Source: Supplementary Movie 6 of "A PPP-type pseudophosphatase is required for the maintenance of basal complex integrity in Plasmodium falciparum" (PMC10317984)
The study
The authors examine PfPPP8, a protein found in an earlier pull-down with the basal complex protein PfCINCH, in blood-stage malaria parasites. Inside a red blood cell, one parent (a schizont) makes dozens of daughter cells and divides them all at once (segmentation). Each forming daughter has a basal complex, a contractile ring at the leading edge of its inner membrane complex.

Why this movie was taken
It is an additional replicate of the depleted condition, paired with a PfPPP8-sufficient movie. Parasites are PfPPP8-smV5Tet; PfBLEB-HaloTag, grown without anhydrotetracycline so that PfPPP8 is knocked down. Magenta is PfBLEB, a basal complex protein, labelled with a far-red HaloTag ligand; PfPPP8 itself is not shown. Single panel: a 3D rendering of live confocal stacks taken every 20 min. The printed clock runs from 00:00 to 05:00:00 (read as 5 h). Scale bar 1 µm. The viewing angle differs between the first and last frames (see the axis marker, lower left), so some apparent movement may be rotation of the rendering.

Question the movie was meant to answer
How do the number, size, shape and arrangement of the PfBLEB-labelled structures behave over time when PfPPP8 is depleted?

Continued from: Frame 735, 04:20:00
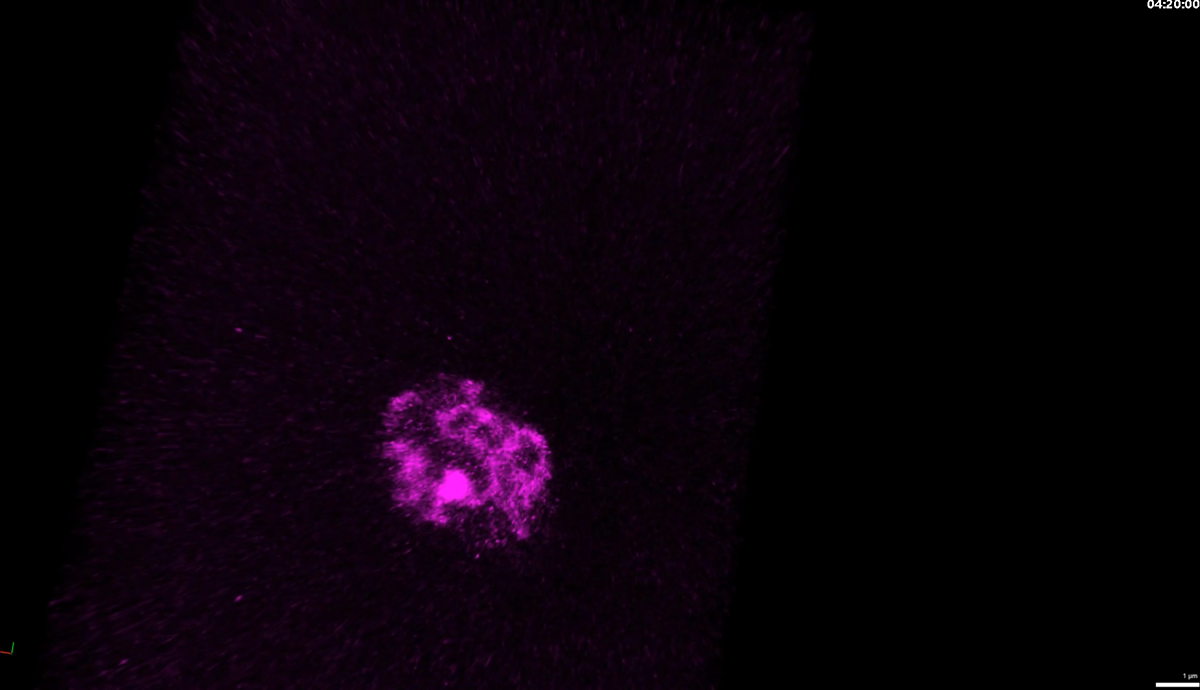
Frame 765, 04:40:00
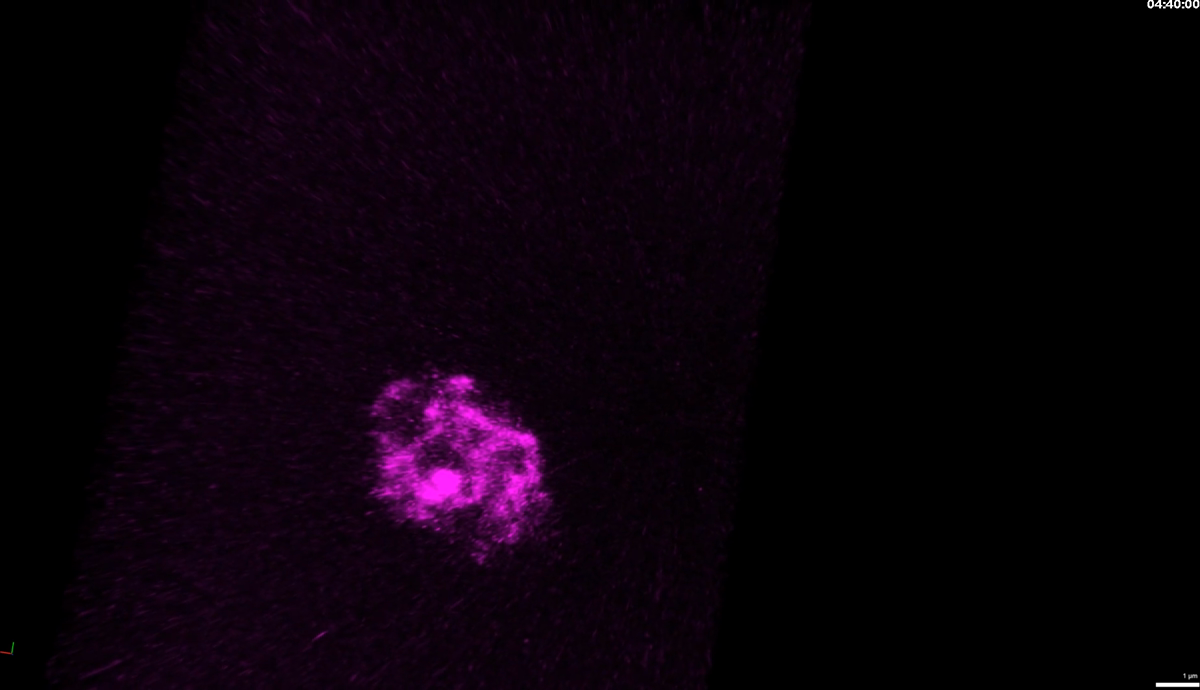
The schizont has reshaped its PfBLEB network again without resolving it into small, separate rings, even this late in the recording. The change comes with the 04:40 time point and then holds through a slight turn of the view, so rotation explains little of it, although the parasite may have shifted.

The small outline of about 0.5 µm that had stayed distinct is replaced by a patch and a thick PfBLEB strand running to the edge compartment. If it was a basal complex, it did not leave a recognisable tighter ring; it may have tilted, been overlain or lost its form. The edge compartment keeps a dim interior of roughly 0.6 µm but has a less even border, so its narrowing has not clearly continued. Beside the focus, a gap of about 1 µm is now better enclosed, and a strand separates it from the still-open wide gap.

Such linked, unequal compartments fit poorly coordinated basal complexes without PfPPP8, though PfBLEB around nuclei could look similar. The focus is broader and joins neighbouring PfBLEB, but stays intense.

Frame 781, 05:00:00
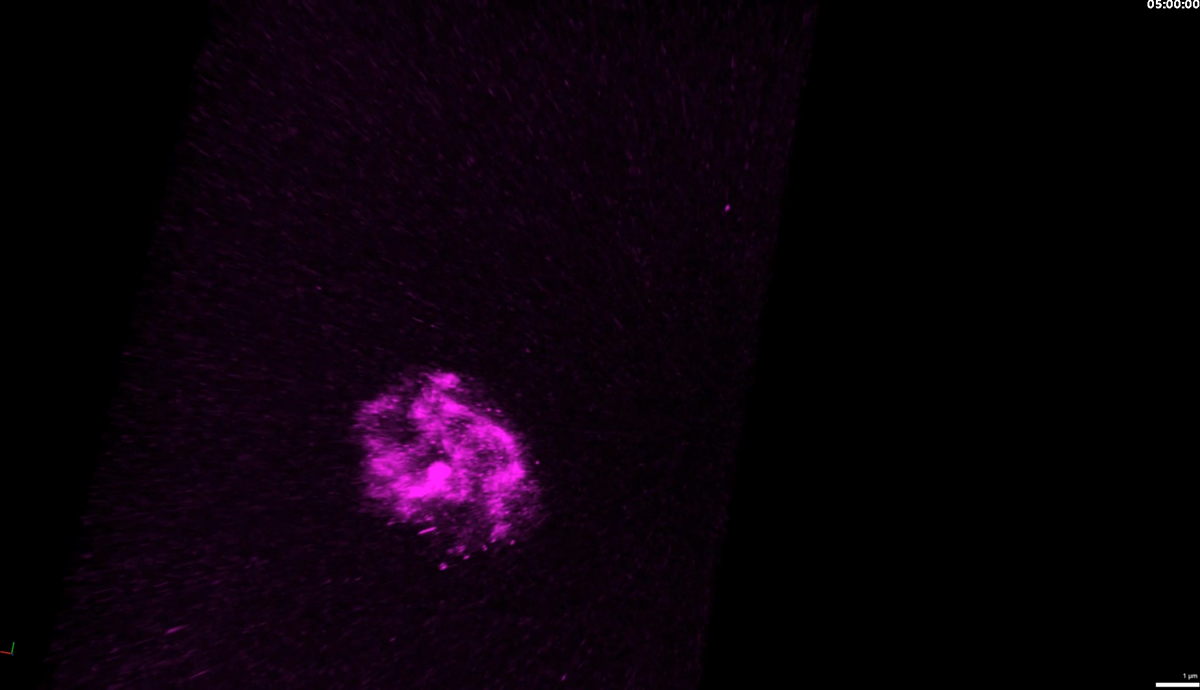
The schizont reaches the end of the recording without resolving PfBLEB into small, separate contracted rings. The change comes with the 05:00 time point and holds through a slight turn, so rotation explains little of it. The edge compartment fills with grainy PfBLEB behind a smooth outer band roughly 2 µm long, and from wall to wall it is now wider than at 04:40, about 1.3 against 1.0 µm, so it no longer reads as a narrowing basal complex. The gap beside the focus, about 1 µm and fairly enclosed at 04:40, loses the strand dividing it from its neighbour, leaving one irregular, open dim region. My 04:40 reading of better enclosure was therefore short-lived. Outlines also look softer overall, so parasite movement or poorer focus may contribute.

Completed segmentation should leave many compact basal complexes, as the paired PfPPP8-sufficient schizont does at its end. Linked bands and unequal gaps instead fit disorganised, uncoordinated rings without PfPPP8, although overlap, PfBLEB around nuclei or a merely delayed schizont remain possible.

The focus has a rounder core but runs into a bright band beside it, so the accumulation as a whole is no smaller than at 04:40. Having persisted for all 5 h, it best fits a stable accumulation. The tiny specks along the parasite's border are too sharp and isolated to call shed PfBLEB.

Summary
In *Plasmodium falciparum* segmentation, each daughter's inner membrane complex grows behind a basal complex ring. Normally the many rings widen together to about 1 µm and then contract (PMC11175456), helping separate daughters from shared cytoplasm. PfBLEB reports this ring in one schizont depleted of PfPPP8. At 00:00 PfBLEB was grainy and patchy, with one bright focus. From 00:40 to 01:20 it gathered into about eight small outlines, most 0.5–0.7 µm across and fairly alike. This order was then lost. Two neighbours behind the edge band gave way to one oval nearly 2 µm long by 02:20, as the wall between them faded. A ring at the tapered tip dissolved into grainy PfBLEB at 02:40. The oval was indistinct at 02:40–03:00, but an outline reappeared in the same place at 03:20 and rounded up at 03:40. Measured from wall to wall, that edge compartment went only from about 1.15 µm at 03:20 to 0.95 µm at 04:20, little more than the spread between viewing angles, and read about 1.3 µm at 05:00. A gap beside the focus held near 0.5–0.6 µm from 02:20 to 04:20. The schizont therefore built early rings, but I saw no coordinated contraction or separated daughters.

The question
The movie answers partly. Number: distinct outlines fall from about eight to ten at 01:00–01:20 to about three to seven later, a rough count because crowding can hide rings. Size: fairly matched at 01:20, then very uneven from 02:20, with gaps from about 0.5 to 1.8 µm side by side. Shape and arrangement: small round outlines become linked, irregular compartments with shared borders, and no compact set of rings is present at 05:00. The paired PfPPP8-sufficient schizont differs. Its rings stay numerous and similar, then draw into compact bright clusters while the labelled outline shrinks by about half. Here that outline shrinks by about a fifth by 03:40 and recovers by 05:00. The other depleted schizont also goes from many small rings to a few large, unequal loops, ending in linked bars. This fits early rings forming but not staying separate and matched without PfPPP8, which is required for segmentation (PMC11175456). With one cell per movie, delay or poor health in this schizont cannot be excluded, and some outlines could surround nuclei.

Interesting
First, two small outlines became one large one between 01:20 and 02:20. Their basal complexes may have joined when a shared border failed, which could enclose several nuclei in one daughter, as the conjoined daughters of PfCINCH-deficient parasites do (PMC6522492). I am fairly sure of the change in pattern but only moderately sure of joining, since 20 min steps and projection could hide a wall. Faster imaging with inner membrane complex and nuclear markers, or expansion microscopy at matched stages, would test it.

Second, one bright PfBLEB focus is present from 00:00, before distinct outlines, to 05:00. It could be an aggregate or organelle-associated pool that fails to supply rings. Persistence is near certain; identity is not, and its display is saturated, so gain or loss of protein cannot be read. It did not stand out in the other depleted movie, so it may be particular to this cell. Photobleaching recovery and food-vacuole and second basal complex markers would test this.

Third, neither lasting compartment contracts: one stays near 0.55 µm and the other ends no smaller than it began. Rings without PfPPP8 may be unable to close, or may never receive the signal. Confidence is low. Tracking ring perimeter in 3D, with a plasma membrane marker and longer imaging, would show whether any close and whether daughters ever separate.

